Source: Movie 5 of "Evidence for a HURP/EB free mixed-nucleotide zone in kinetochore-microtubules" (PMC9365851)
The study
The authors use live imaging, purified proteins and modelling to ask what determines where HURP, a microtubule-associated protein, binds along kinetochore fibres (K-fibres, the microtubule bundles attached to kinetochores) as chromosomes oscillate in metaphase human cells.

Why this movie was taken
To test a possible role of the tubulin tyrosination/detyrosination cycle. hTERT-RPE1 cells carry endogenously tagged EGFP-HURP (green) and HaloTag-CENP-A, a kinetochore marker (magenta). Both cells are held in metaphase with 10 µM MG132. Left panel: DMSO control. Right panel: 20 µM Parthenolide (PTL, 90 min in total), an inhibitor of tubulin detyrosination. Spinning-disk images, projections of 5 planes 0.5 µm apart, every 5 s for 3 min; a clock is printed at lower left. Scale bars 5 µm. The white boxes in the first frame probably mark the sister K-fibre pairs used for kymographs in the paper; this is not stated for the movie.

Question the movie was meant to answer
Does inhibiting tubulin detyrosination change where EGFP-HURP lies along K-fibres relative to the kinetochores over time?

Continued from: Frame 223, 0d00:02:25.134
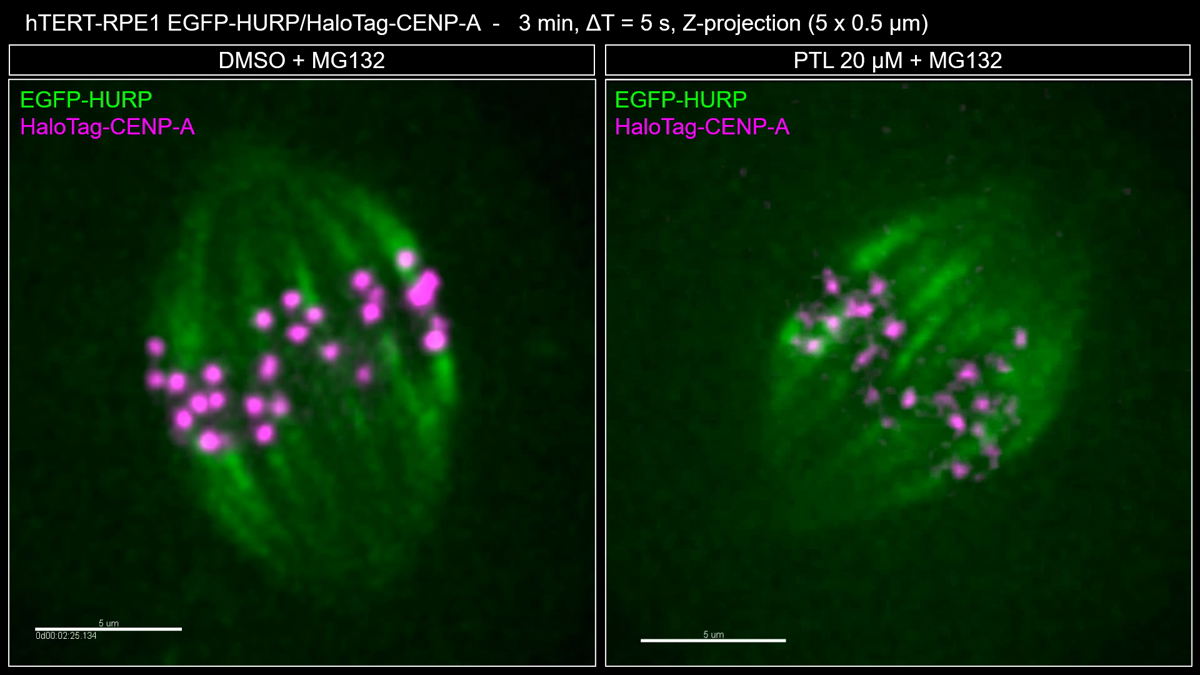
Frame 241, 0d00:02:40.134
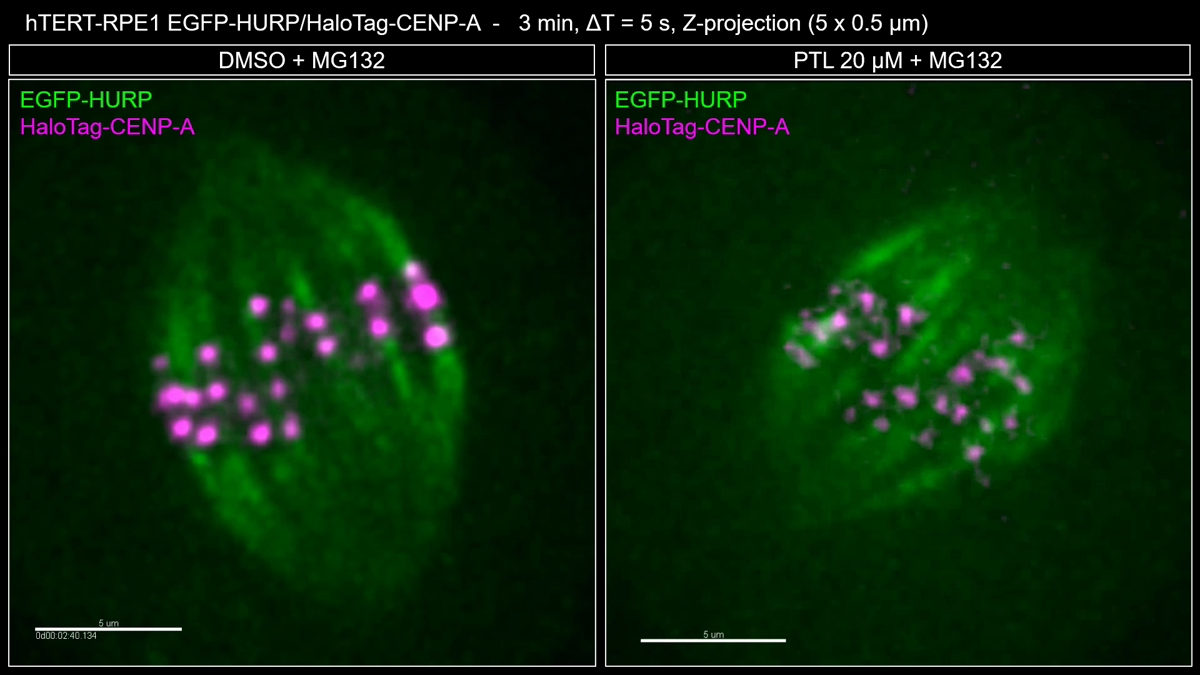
Sister pairs in the control keep oscillating out of phase. A mid-plate pair recoils from about 1.4 to 0.9 µm. Its HURP stripe touches the nearer kinetochore through most of the interval, but that kinetochore backs off about 0.3 µm in the last step and a dim space of about half a micrometre appears, probably the start of renewed growth. The pair beside the far flank re-stretches from about 1.1 to 1.3 µm. Its leading kinetochore advances about 0.6 µm, mostly in the last step, toward a sharpening HURP stripe on the opposite side, probably as that K-fibre shortens, while HURP falls further behind its trailing sister, from about 0.6 to 1.2 µm. In the other half of the plate, kinetochores move toward both poles, so rotation cannot explain everything. A neighbouring mid-plate pair fades, probably leaving the imaged depth.

In the parthenolide cell, the tracked pair continues its second poleward run, travelling about 0.65 µm at nearly constant spacing. Its leader closes to about 0.7 µm from the bright end of a HURP stripe that hardly moves, with fainter HURP between. Other central kinetochores stay put and keep their gaps. One pair thus approaches HURP, retreats and approaches again without normal detyrosination, though pairing remains tentative.

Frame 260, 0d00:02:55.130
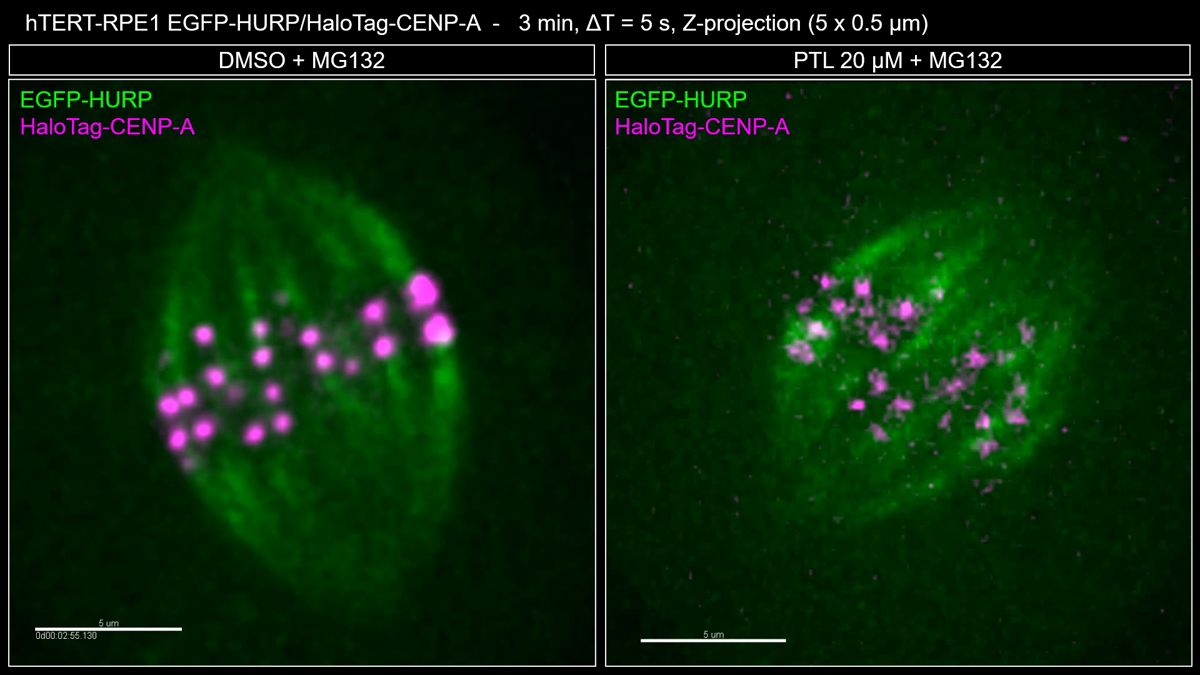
Sister pairs in the control are now switching and travelling out of phase. Beside the far flank, a pair travels about 0.65 µm at nearly constant spacing and shows both sides of the cycle: its leader meets the HURP stripe ahead, completing the earlier approach, while the dim gap behind its trailing sister widens from about 1.2 to 1.5 µm, as expected if one K-fibre shrinks and the other grows with HURP-poor lattice. A brighter edge fibre nearby makes the trailing gap less certain. Much of that half moves the same way and some of the other half moves oppositely, so plate rotation contributes.

A strongly stretched mid-plate pair recoils from about 1.7 to 0.9 µm: its former leader backs off about 0.8 µm while its sister hardly moves, so that K-fibre has probably stopped shortening and begun to grow. No clear gap opens there, because a sharpening HURP stripe still reaches the retreating kinetochore. A HURP-poor tip may not yet be resolvable, or another fibre may overlap as the kinetochore changes depth.

In the parthenolide cell, HURP stays chromosome-side and a probable pair shifts about 0.3 µm without changing spacing. Returning CENP-A noise prevents pairing elsewhere, so this step adds little to the earlier evidence that HURP positioning persists despite the drug.

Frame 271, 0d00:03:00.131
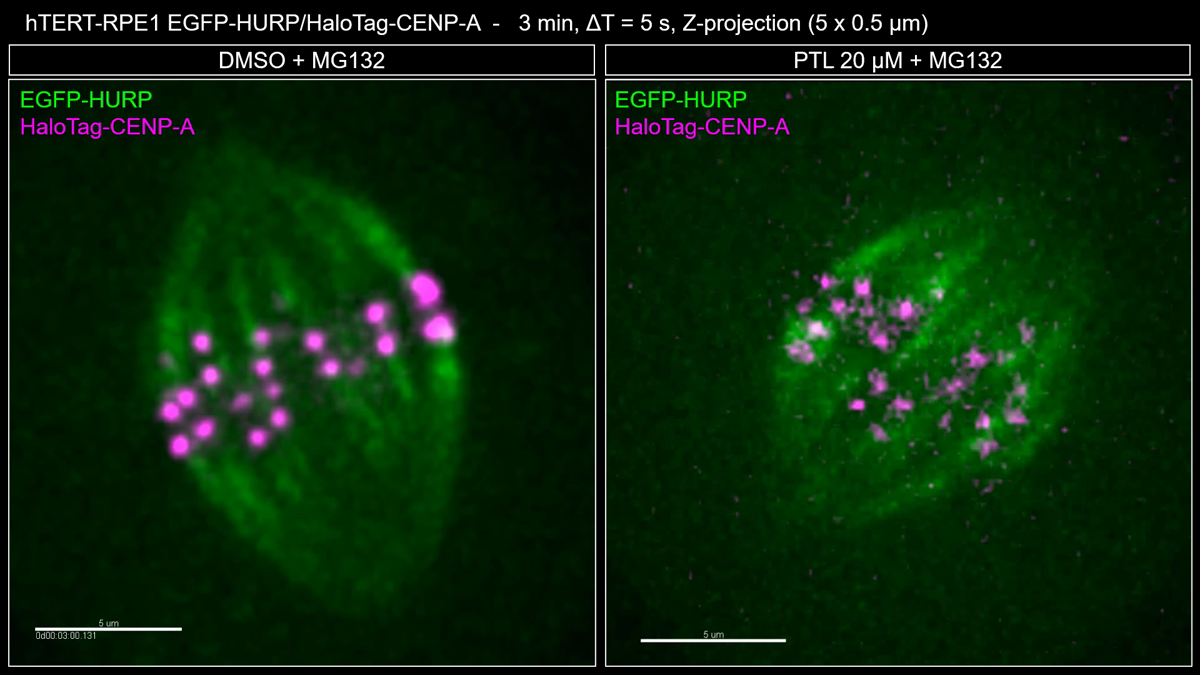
The mid-plate control pair that was recoiling has now probably completed its reversal: both CENP-A spots travel about 0.35 µm away from the former leader's pole at a steady spacing of about 1.0 µm. The former leader loses most of its overlap with HURP as the stripe lags, which fits early growth of a HURP-poor tip. The stripe blurs and is slightly offset, however, so a true gap is unproven. A neighbouring pair relaxes from about 1.5 to 1.2 µm, while toward the other flank a sharpening HURP stripe meets a nearly stationary kinetochore, so depth can alter apparent contact.

The parthenolide cell repeats its last image exactly, background specks included, so its stillness says nothing about dynamics.

Over the movie, chromosome-side HURP, approaches to HURP stripes and one likely gap-opening reversal all occur with parthenolide. Detyrosination therefore probably does not set HURP's position, although this comparison covers one cell each and does not show how far the drug lowered detyrosination.

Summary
Each sister kinetochore pair sits between two K-fibres: when one shrinks and leads, the other grows and trails. If HURP binds older lattice but not fresh tubulin, a shrinking fibre should bring its kinetochore up to HURP, while a growing one should leave a HURP-poor tip. From 0:00, both cells stay in metaphase with HURP enriched near the chromosomes. In the control, pairs stretch, travel and recoil out of phase. Gaps open behind neighbouring trailing kinetochores at 0:15-0:45, reaching about 1.7 µm on two fibres. Mid-plate, a kinetochore touching HURP from 0:45 backs off from 1:25, leaving a gap of about 1.2 µm by 1:45-2:00; it returns to HURP by 2:15 and begins to part again at 2:40. At 2:40-2:55 one pair's leader meets HURP while the gap behind its sister widens. Plate rotation and bowing add to these movements.

In the parthenolide cell, one central pair does much the same. Its leader approaches a nearly stationary HURP stripe (0:55-1:25), touches it, then retreats about 1 µm, leaving a gap of about 1.5 µm (1:35-2:15), and approaches again (2:15-2:40). Growth and shrinkage are inferred from CENP-A movement, since tubulin is unlabelled.

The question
Partly answered. Parthenolide did not visibly abolish HURP's chromosome-side position or its changing distance from kinetochores: the tracked pair's approach, gap and second approach resemble the control's mid-plate cycle (0:45-2:15). Detyrosination is therefore probably not the main cue. Small changes in gap length or timing cannot be excluded: there is one cell per condition, the parthenolide evidence rests largely on one pair, CENP-A is fragmented and noisy under the drug, and depth is projected. Nothing here shows that detyrosination fell. In U2OS cells, parthenolide lowered it to about a fifth on blots and left spindle microtubule turnover unchanged, but also bound the kinetochore protein BUGZ (PMC12219771). The final parthenolide image repeats the previous one and adds nothing.

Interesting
First, neighbouring kinetochores often shift together while individual pairs stretch or recoil (0:35, 1:35, 2:15). Links between neighbouring K-fibres could share forces; other work proposes elastic linkages, though they seem weaker than those between a K-fibre and its bridging fibre (PMC4728446). Confidence is moderate, because whole-cell movement contributes; 3D tracking with pole markers, before and after weakening crosslinkers, would test it.

Second, the mid-plate and parthenolide gaps each last about 40 s or more with a nearly steady HURP edge, although HURP exchanges with a half-time near 25 s in metaphase HeLa cells (PMC10361663). The edge is therefore probably maintained by a binding preference rather than by molecules left behind. Not every retreat shows a gap: one control kinetochore recoils about 0.8 µm by 2:55 while still touching HURP. Confidence is moderate for the first and low for the second; photobleaching HURP on single K-fibres with a growing-end marker such as EB3 would help.

Third, HURP looks strongest on some outer fibres, at several times in both cells. These fibres may hold more microtubules or bind HURP more densely, though projection could exaggerate this. Confidence is low to moderate; the HURP-to-tubulin ratio per fibre, measured in 3D, would separate these.

